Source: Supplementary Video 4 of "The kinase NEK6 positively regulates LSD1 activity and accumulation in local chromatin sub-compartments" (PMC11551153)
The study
The authors ask how NEK6 relates to LSD1 in cells, and whether phase separation plays a part in where the two proteins are found in the nucleus.

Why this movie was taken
It tests a protein in the light-inducible Corelet system in living HEK293 cells. A nuclear-targeted ferritin core carrying iLID and EGFP (green) is co-expressed with the protein of interest fused to mCherry and SspB (red). Blue light makes iLID bind SspB, bringing many copies of the protein onto each core. Here the protein is most likely full-length, catalytically inactive LSD1 (K661A); file order supports this, but the supplement's bracketed numbering is inconsistent, so NEK6 cannot be fully excluded. One confocal view of a nucleus, both channels overlaid. Blue light (488 nm) is on for 20 s; the stated interval is 0.25 s (methods say 5 frames/s), but the file has 38 frames, so timing per frame is uncertain. No clock or scale bar.

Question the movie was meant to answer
Does the distribution of the core and the fused protein in the nucleus change during blue light, and if so how?

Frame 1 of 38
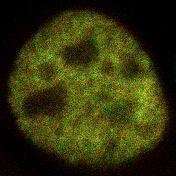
The nucleus of this living HEK293 cell holds both halves of Corelet: ferritin cores, each a 24-subunit shell displaying iLID and EGFP, and the test protein, probably catalytically inactive LSD1, fused to mCherry and SspB. LSD1 normally works on chromatin, removing methyl groups from histone H3 with partners such as CoREST. In the dark, iLID hides its SspB-binding peptide; blue light exposes it within seconds, so each core can gather up to 24 copies of the protein. If those copies attract one another or shared partners strongly enough, the loaded cores should condense into droplets. If not, they should stay dispersed although bound. The experiment probes that difference.

At present the system is largely dispersed. EGFP and mCherry fill the nucleoplasm together, and no compact foci stand out, but the nucleoplasm is not perfectly even: a faint mottling appears in both signals at the same places, as chromatin of uneven density would produce. Both are depleted from two large and several smaller compartments, probably nucleoli, whose dense interior would be expected to exclude bulky cores. The brighter zone near one nuclear edge is broad and diffuse, so it more likely reflects local crowding or nuclear thickness than a condensate. Overlap alone does not show binding, and because 488 nm light both excites EGFP and activates iLID, this frame may already include the first moments of activation.

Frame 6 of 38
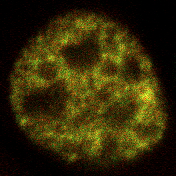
The loaded cores are leaving their near-even dispersion and gathering into patches within the first seconds of blue light. The largest single step comes between the first two frames, when the unevenness shared by EGFP and mCherry rises by about a third; it then climbs more gradually, to roughly one and a half times its starting value by frame 6. This fits iLID capturing SspB, so that each core carries many copies of the test protein and weak contacts add up. The patches are irregular and connected, with soft edges, so they could be early condensation or multivalent cores sticking to chromatin or shared partners; without a DNA marker these cannot be separated.

The broad zone near one nuclear edge has tightened into the strongest accumulation while the nucleoplasm on its inner side dims, so thickness alone, suggested earlier, no longer explains it; existing local abundance probably favoured assembly there. The presumed nucleoli stay depleted and in place, so the protein is redistributing within the nucleoplasm.

EGFP drops by about 16% in that same first step while mCherry rises by about 4%, and both then stay almost level. Ordinary bleaching would continue, so the drop is more likely reversible photoswitching, which GFP is known to show (PMC4169462), or perhaps energy passing from EGFP to mCherry as the two halves bind; it is not core loss.

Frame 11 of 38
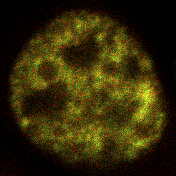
The loaded cores keep condensing, at a slower pace than at first, now mainly by strengthening existing patches rather than seeding many new ones. The accumulation near the nuclear edge had a strong upper part and a weaker lower one; the lower part now gains most, and by frames 10–11 the two form a continuous, brighter curved band. The nucleoplasm on its inner side, already dark by frame 6, does not darken further, so the added material is probably drawn from a wider nuclear pool rather than only from next door. EGFP and mCherry rise together in these patches, so core and test protein still appear to travel as one assembly.

Smaller patches also become more distinct: one beside the upper presumed nucleolus, another at the nuclear periphery, and a rim around a small depleted compartment. Most hold their positions across successive frames, so they are not noise, and their slow, in-place growth suggests that chromatin confines or anchors them. The rim could reflect binding to perinucleolar chromatin, or simply cores crowded out of the compartment. No patch has clearly rounded up or fused, so liquid-like behaviour remains unproven, although multivalent clustering is better supported than before.

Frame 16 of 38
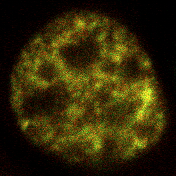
The loaded cores keep consolidating at about the same modest pace as over the previous interval, and they are settling into a network rather than separate droplets. Core and test protein are drawn into narrower strands that run between the presumed nucleoli, while the nucleoplasm between strands becomes modestly darker. The band near the nuclear edge tightens into a dense mass with a thinner tail instead of spreading further, and EGFP and mCherry remain together throughout.

The peripheral patch and those near the upper and lower nuclear borders persist in place, without clear fusion or rounding. Assemblies carrying up to 24 proteins are probably too bulky to enter dense chromatin easily, so they may be collecting in the channels between chromatin domains; in other Corelet work, softer, open chromatin was the most permissive place for condensates (PMC12254321). Binding to chromatin could give a similar pattern. The rim around the small depleted compartment now blends into neighbouring strands, which slightly weakens the idea that it marks specific perinucleolar binding.

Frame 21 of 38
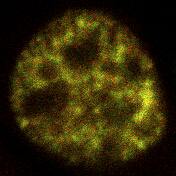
The loaded cores are now mostly rearranging within the existing network, with little new assembly. The dominant mass near the nuclear edge thickens along its former thin tail and gains a blunt, bright lower end, while its upper and lower parts stay joined by a bridge that narrows and refills from frame to frame. The nucleoplasm on its inner side stays depleted but does not darken further.

Elsewhere the changes are uneven. A small focus in the nuclear interior, barely visible before, becomes more compact and recurs in place. Of the patches near the lower border, the middle one softens while the one nearer the dominant mass holds its strength, and the small peripheral patch dims only slightly. Large assemblies may be gaining material as some weaker ones lose it, as in coarsening, but slight movement out of the confocal plane could also dim small patches.

EGFP and mCherry still overlap, and the presumed nucleoli remain depleted. The mass stays elongated and irregular, without clear rounding or fusion, so chromatin probably still constrains it; a freely flowing liquid droplet remains undemonstrated.

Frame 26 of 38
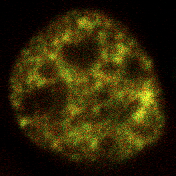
The loaded cores change little in total clustering: they rearrange locally within the same network, with no clear new assembly. In the dominant mass near the nuclear edge the lower end brightens most, so the mass now looks like two bright lobes joined by a thinner neck. The neck is visible in some frames but fills in again in others, so this is probably material shifting within an uneven, chromatin-confined assembly rather than true fission.

The patch beside the upper presumed nucleolus, toward the nuclear edge, becomes clumpier, and the one at the upper border broadens slightly. In contrast, the lower-border patch nearest the dominant mass begins to fade. The rim around the small depleted compartment turns patchier, with more material on one side, which further weakens specific perinucleolar binding.

The interior focus flickers, dim at frames 25–26 but clear at frame 24, and on average keeps its strength; the small peripheral patch remains distinct. One patch fading while the dominant mass gains would suit coarsening, but small foci are not disappearing, so the evidence is mixed, and a slight focal shift could dim one side of the nucleus. EGFP and mCherry still overlap. Patches that stay in place while their outlines fluctuate fit multivalent assemblies exchanging or shifting material around anchored sites, but without fusion or rounding, liquid behaviour is still unproven.

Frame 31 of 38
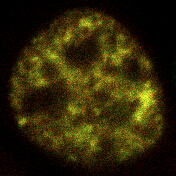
The loaded cores are gathering again, slowly: over these frames clustering rises modestly in both EGFP and mCherry, outside the dominant mass as well as within the nucleus as a whole. The upper-border patch and the larger interior patch beside the lower presumed nucleolus strengthen, while the lower-border patch nearest the dominant mass fades into a diffuse band. Material may be leaving some sites and collecting at others, although a slight tilt or focal shift could brighten one side and dim the other.

In the dominant mass near the nuclear edge, the neck partly fills in and the two lobes become one slanted, continuous streak. That supports reversible rearrangement over fission, and it is not fusion of separate droplets, since a bright bridge already joined the lobes.

The patch beside the upper presumed nucleolus loses its compact, bright clumps and spreads into a looser, branched shape. Cores are probably redistributing locally, or the surrounding chromatin is moving slightly; a single confocal plane cannot separate these.

The small peripheral patch and the interior foci persist in place, EGFP and mCherry still overlap, and the presumed nucleoli remain depleted. If surface tension dominated, the streak should shorten and round; it does not, staying about two and a half to three times as long as wide, so chromatin confinement or binding, or a slowly relaxing, gel-like assembly, remains more likely over these few seconds.

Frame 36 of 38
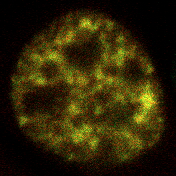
The loaded cores go on collecting slowly in the smaller patches, within a network whose layout largely holds. The cluster in the lower interior brightens and breaks into clearer clumps, and the small interior focus becomes more distinct from its surroundings in several frames, with EGFP and mCherry rising together. The total gain is small beside that of the first seconds.

The dominant mass near the nuclear edge does not share in this growth. Its lower lobe fades until frame 35 and then returns at frame 36, when the slanted streak again resolves into a compact upper lobe and a smaller lower one joined by a narrower neck. Since this neck has already appeared and filled in before, its return favours reversible redistribution over fission. The upper lobe is somewhat more compact, but the whole mass has not rounded into a droplet.

The small peripheral patch softens without disappearing. These unequal, local changes fit cores moving between nearby chromatin-confined sites, although slight chromatin or focal movement could contribute, because several sites on the dominant-mass side dim while the opposite side brightens.

EGFP and mCherry still overlap and the presumed nucleoli stay depleted. Blue light has therefore been accompanied by lasting, shared clustering, but this movie alone does not establish liquid–liquid phase separation.

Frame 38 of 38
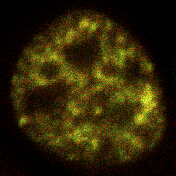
The loaded cores end the movie with no measurable further assembly over these last two steps and only small local shifts. In the dominant mass near the nuclear edge, the upper lobe stretches along the edge again, so the compaction at frame 36 was a fluctuation, not the start of rounding. An interior focus and the small peripheral patch sharpen slightly in place, changes close to frame-to-frame flicker.

Across the movie, core and test protein went from nearly diffuse to a shared, lasting network outside the presumed nucleoli. About half of the gain in clustering came by frame 6 and three quarters by frame 16; after a pause, smaller patches slowly supplied the rest. This fits light-driven multivalency strengthening weak contacts.

The study's companion movies help. In two LSD1 nuclei filmed after blue light ends, similarly irregular patches even out, losing half of their extra unevenness in roughly 7–12 s at the stated 5 s interval, so such clustering depends on light and is reversible. NEK6 on the same kind of core instead forms small, round foci. Crowding by chromatin alone therefore probably does not set the irregular shape here; the test protein's own contacts, perhaps with chromatin, matter too. A core-only control and photobleaching recovery would test the protein's contribution and liquid-like exchange.

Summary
In Corelet, blue light exposes the SspB-binding peptide on iLID, so each nuclear ferritin core can gather up to 24 copies of the test protein, probably LSD1 K661A. Weak contacts between loaded cores, or with chromatin and its partners, then add up.

At frame 1, EGFP and mCherry are broadly dispersed, with faint shared mottling, and depleted from the presumed nucleoli. The largest single step comes between frames 1 and 2, and about half of the whole gain in clustering is in place by frame 6 (about 1–3 s, depending on the frame interval). Through frames 11–16 (about 2–8 s) the patches strengthen into strands and a dominant mass near one nuclear edge, bringing the gain to about three quarters. Growth pauses around frames 16–21, then resumes slowly, mostly in smaller patches, to frame 36 (about 7–19 s); the last two steps add nothing. Nucleoplasm between the strands darkens across the nucleus, consistent with a limited, nucleus-wide pool. The dominant mass ends with about 5.5% of the nuclear signal, up from 3.7%, and it necks and refills without rounding. Times run from 5 frames/s to 38 frames spread over 20 s.

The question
Yes, the distribution changes. Core and test protein go from nearly diffuse to a shared, irregular network outside the presumed nucleoli, and the clustering lasts to the end. Frame 1 against frame 11 shows the onset; frames 21, 31 and 38 show persistence and slow further growth.

The movie answers the descriptive question clearly, but its mechanism only partly. It has no dark baseline, recovery or core-only control. The study's two LSD1 dissolution movies supply recovery in other nuclei: similar patches even out in the dark, with half-times of roughly 7–12 s, which supports light dependence and reversibility. Co-enrichment fits light-induced binding but does not prove it, since both signals overlapped at the start. No clear fusion, rounding or measured exchange establishes liquid–liquid phase separation. The companion NEK6 movie shows small round foci, while the LSD1 dissolution movies show this irregular texture, so LSD1 is now the well-supported identity; the mutation cannot be read from the movie.

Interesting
1. The starting pattern foretells the final one. The dominant mass forms where both signals were highest at frame 1, and the faint mottling across the nuclear interior already matches the late network moderately (correlation about 0.5 between one signal at the start and the other at the end, near zero when displaced). Chromatin layout or partner-rich regions may seed assembly. I am confident of the match but not the cause, and frame 1 may include the first moments of activation. Repeated light–dark cycles with a DNA marker and CoREST labelling would test whether the same sites reassemble.

2. The same kind of core gives an irregular network here but round foci with NEK6. The shape therefore probably depends on the protein's contacts, not only on chromatin crowding. This compares two cells, whose expression levels may differ. Matched expression, a core-only control and an LSD1 mutant that cannot bind chromatin would test it.

3. Late in the movie a lower-border patch near the dominant mass fades (frames 22–31) while an upper-border patch, a lower-interior cluster and an interior focus strengthen. This could be coarsening, as material moves between sites, or a slight tilt or focal drift. I am sure of the intensity changes, not the cause. Three-dimensional imaging and photobleaching recovery would separate them.

